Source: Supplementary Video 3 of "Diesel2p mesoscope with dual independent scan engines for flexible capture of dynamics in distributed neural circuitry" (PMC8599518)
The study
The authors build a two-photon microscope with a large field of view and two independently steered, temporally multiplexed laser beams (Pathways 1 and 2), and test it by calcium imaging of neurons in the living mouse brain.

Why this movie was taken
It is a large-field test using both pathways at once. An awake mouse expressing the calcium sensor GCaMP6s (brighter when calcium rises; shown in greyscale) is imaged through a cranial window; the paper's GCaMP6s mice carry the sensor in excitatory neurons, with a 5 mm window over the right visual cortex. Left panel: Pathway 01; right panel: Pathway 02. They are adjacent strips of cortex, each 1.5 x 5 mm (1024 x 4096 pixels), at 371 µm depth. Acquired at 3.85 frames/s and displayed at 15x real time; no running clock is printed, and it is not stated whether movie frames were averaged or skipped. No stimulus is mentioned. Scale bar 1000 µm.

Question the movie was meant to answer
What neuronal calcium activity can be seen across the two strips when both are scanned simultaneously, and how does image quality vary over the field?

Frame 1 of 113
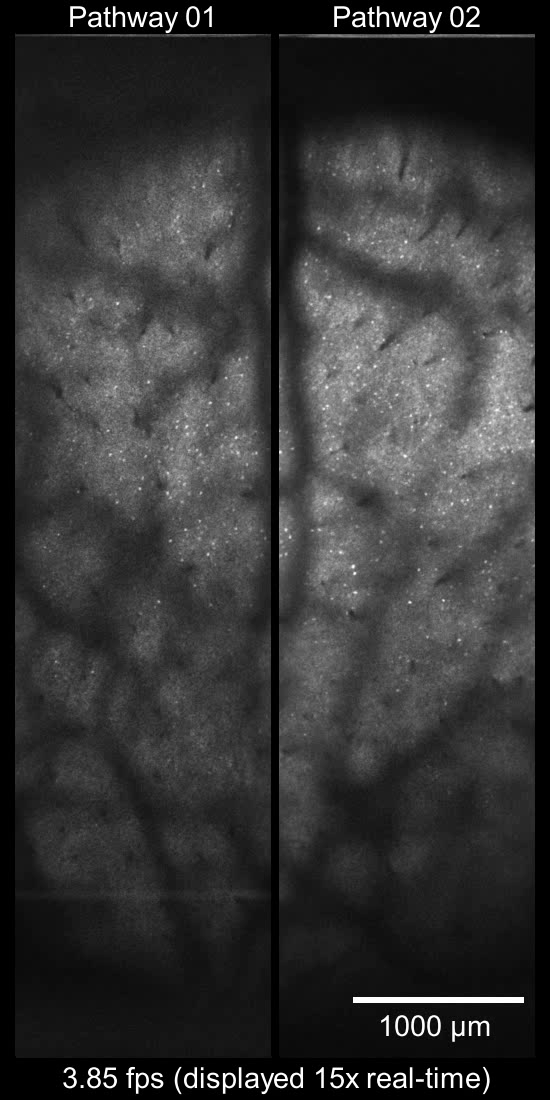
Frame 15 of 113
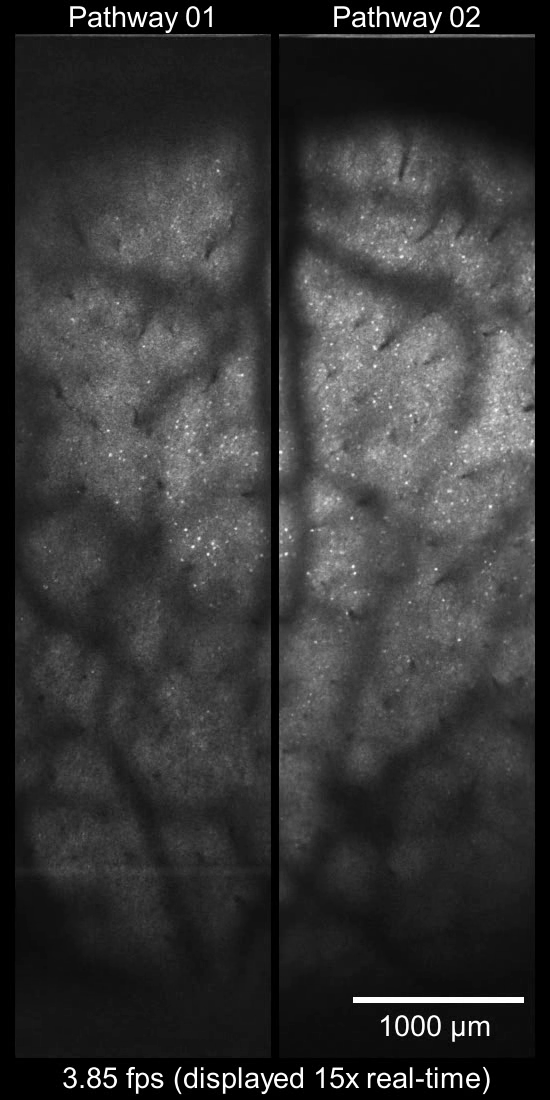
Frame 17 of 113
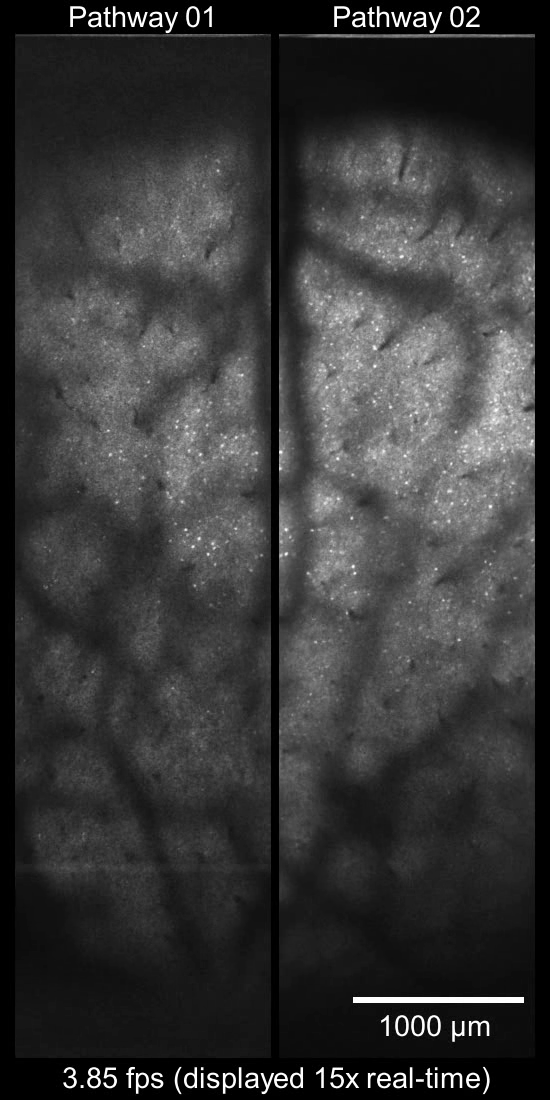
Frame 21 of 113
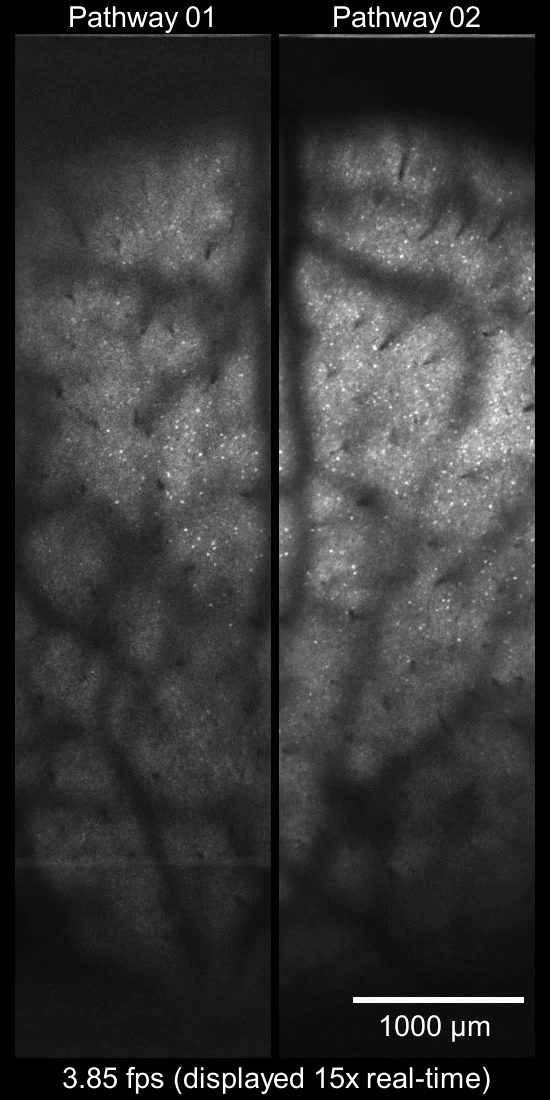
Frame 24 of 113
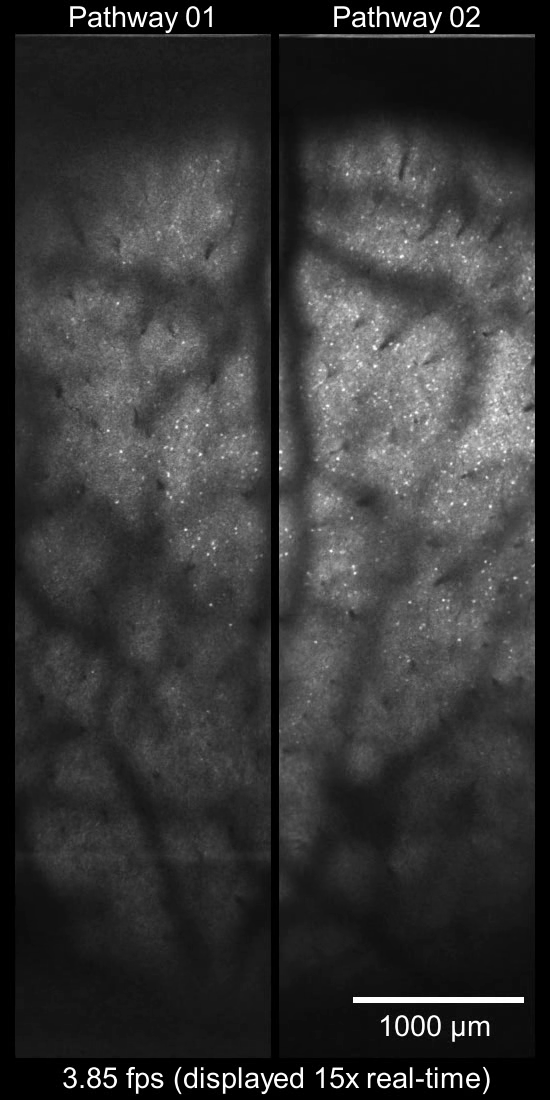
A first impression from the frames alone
Possible duplicated neurons: edge cells on the two sides look like the same cells imaged twice. Seen: in the close-ups, the brightest soma near the inner edge of Pathway 01 and one at the inner edge of Pathway 02 lie at the same level along the strip (clear in frames 15, 45, 85, 97 and 100). Both stay bright through most of the movie. Each sits beside a dark vertical shadow at a similar small offset. Inference: the strips may overlap by very roughly tens of micrometres to 100 µm, or signal may leak between the multiplexed channels. Either would make some edge cells correlate trivially. The notes read matched changes across the border as shared or recurrent drive, so this is a direct competing explanation for the edge cells. It cannot explain the whole patch, which extends well beyond the edge in Pathway 01.

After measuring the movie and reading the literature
The two "adjacent" strips share some neurons
The two brain strips shown side by side overlap by about 100 µm along the middle of their border, so at least 11 neurons there were filmed twice, once by each laser beam, and naturally flicker together.

Two long strips of mouse cortex, each scanned by its own beam, are shown as neighbours. The first reader saw one bright cell on each side of the border at the same height and asked whether it was one cell seen twice. It is, and it is not alone: all 11 of the 11 Pathway 1 cells detected in the shared zone have a double in Pathway 2.

Sliding one inner edge over the other gives a single sharp agreement at 17 pixels, about 99 µm, for both the still picture and the flicker over time. Shuffled positions give about one match instead of 12. Eleven of the 12 paired traces correlate at 0.80 or more. Ten of the 11 cells lie in a 0.75 mm stretch of mid-strip, and one lies lower.

Some measurements are less kind. Twenty-three of 35 Pathway 2 cells lack a detected partner, and five show weak traces at the predicted spot. The top rows give no reliable fit, and their vessel shadows match less well. The dimmer Pathway 1 image and slight scan distortion could explain this, but neither was tested. Overlap along the whole strip is therefore inferred.

Structured leakage between beams should place cells at the same position in both panels. None is seen, though an artificial 1% leak would have shown. Smeared leakage would escape this test, but would not make crisp cell bodies (inference). The authors' blocked-beam images agree. Video 5, overlapped on purpose, shows doubled cells, with 17 of 25 above r = 0.5; Videos 4 and 6 give no unique match.

Cells near the border correlate across it at 0.099 with doubles included. Excluding the overlap gives 0.051-0.056, from as few as 10 and 3 cells on the two sides, or 0.036 in a better-populated band. Doubles inflate similarity at the border but do not explain everything: cross-strip pairs 100-160 µm apart still average 0.061, against 0.023 within strips.

The paper calls the strips adjacent and, in passages read, mentions neither overlap nor removal of doubles, while Fig. 2c shows the repeated constellation. Whether doubles were counted among the 5,874 neurons, or lift the short-distance end of Fig. 2h, cannot be tested here. By rough inference the effect would be small.

Doubled cells trail in Pathway 2, which cautions against reading cross-strip delays from the video; the cause is untested. The finding is real, but it is an acquisition overlap, not biology.

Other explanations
1. Leakage between multiplexed channels (about 0.01). Structured leakage should appear at the same position in both panels; dynamics correlation there is -0.001, where an injected 1% leak gives +0.011 (offset scan). This test cannot see smeared leakage from unlocked scanners, and the blocked-beam test for this recording cannot be run here. Smeared light could not make 11 sharp paired somata (inference); the authors' own blocked-beam images show no structured bleed.
2. Different but co-active neighbours (about 0.01). Would need 11 of 11 matching positions with paired traces; same-strip pairs 60-160 µm apart average r = 0.02-0.03 and about 3% exceed 0.7.
3. Chance or display artefact (below 0.01). 12 matches against a shuffled mean of 1.27, maximum 4.

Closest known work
Nearest: PMC8599518 (source, opened), which reports deliberate overlap of its two pathways (Fig. 3b/Video 5). What is left as new is only that the "adjacent" strips of Video 3/Fig. 2c also share at least 11 cells.
PMC8599611 (Quadroscope, opened): says areas from two independent arms can overlap; no doubled cells in the passages read.
PMC12956299 (FPGA mesoscope, opened): compares overlapping ROIs of multiplexed channels as a leakage check; different question.
PMC4951199 (2p-RAM, opened): no match for overlap, stitch or duplicate.
Double counting in overlapping tiles is established general knowledge.

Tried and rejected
Loose peak detector: 80 matches against 45 by chance, mainly edge noise; replaced by a check. Same-position leakage: none, with an injected-leak positive control. Flipped-panel leakage test: a check returned no output, so untested. First template matches in a check were discarded: Video 4 landed on the scale bar, and Video 5 landed near the caption; both redone on cropped panels in a check. Lag as spread of activity across cortex: rejected, since it occurs within the same doubled cell. Not run: a shuffled null for r at predicted pixels; blocked-beam and galvo checks (need raw data). Playback rate was not available, so lags stay in movie frames.

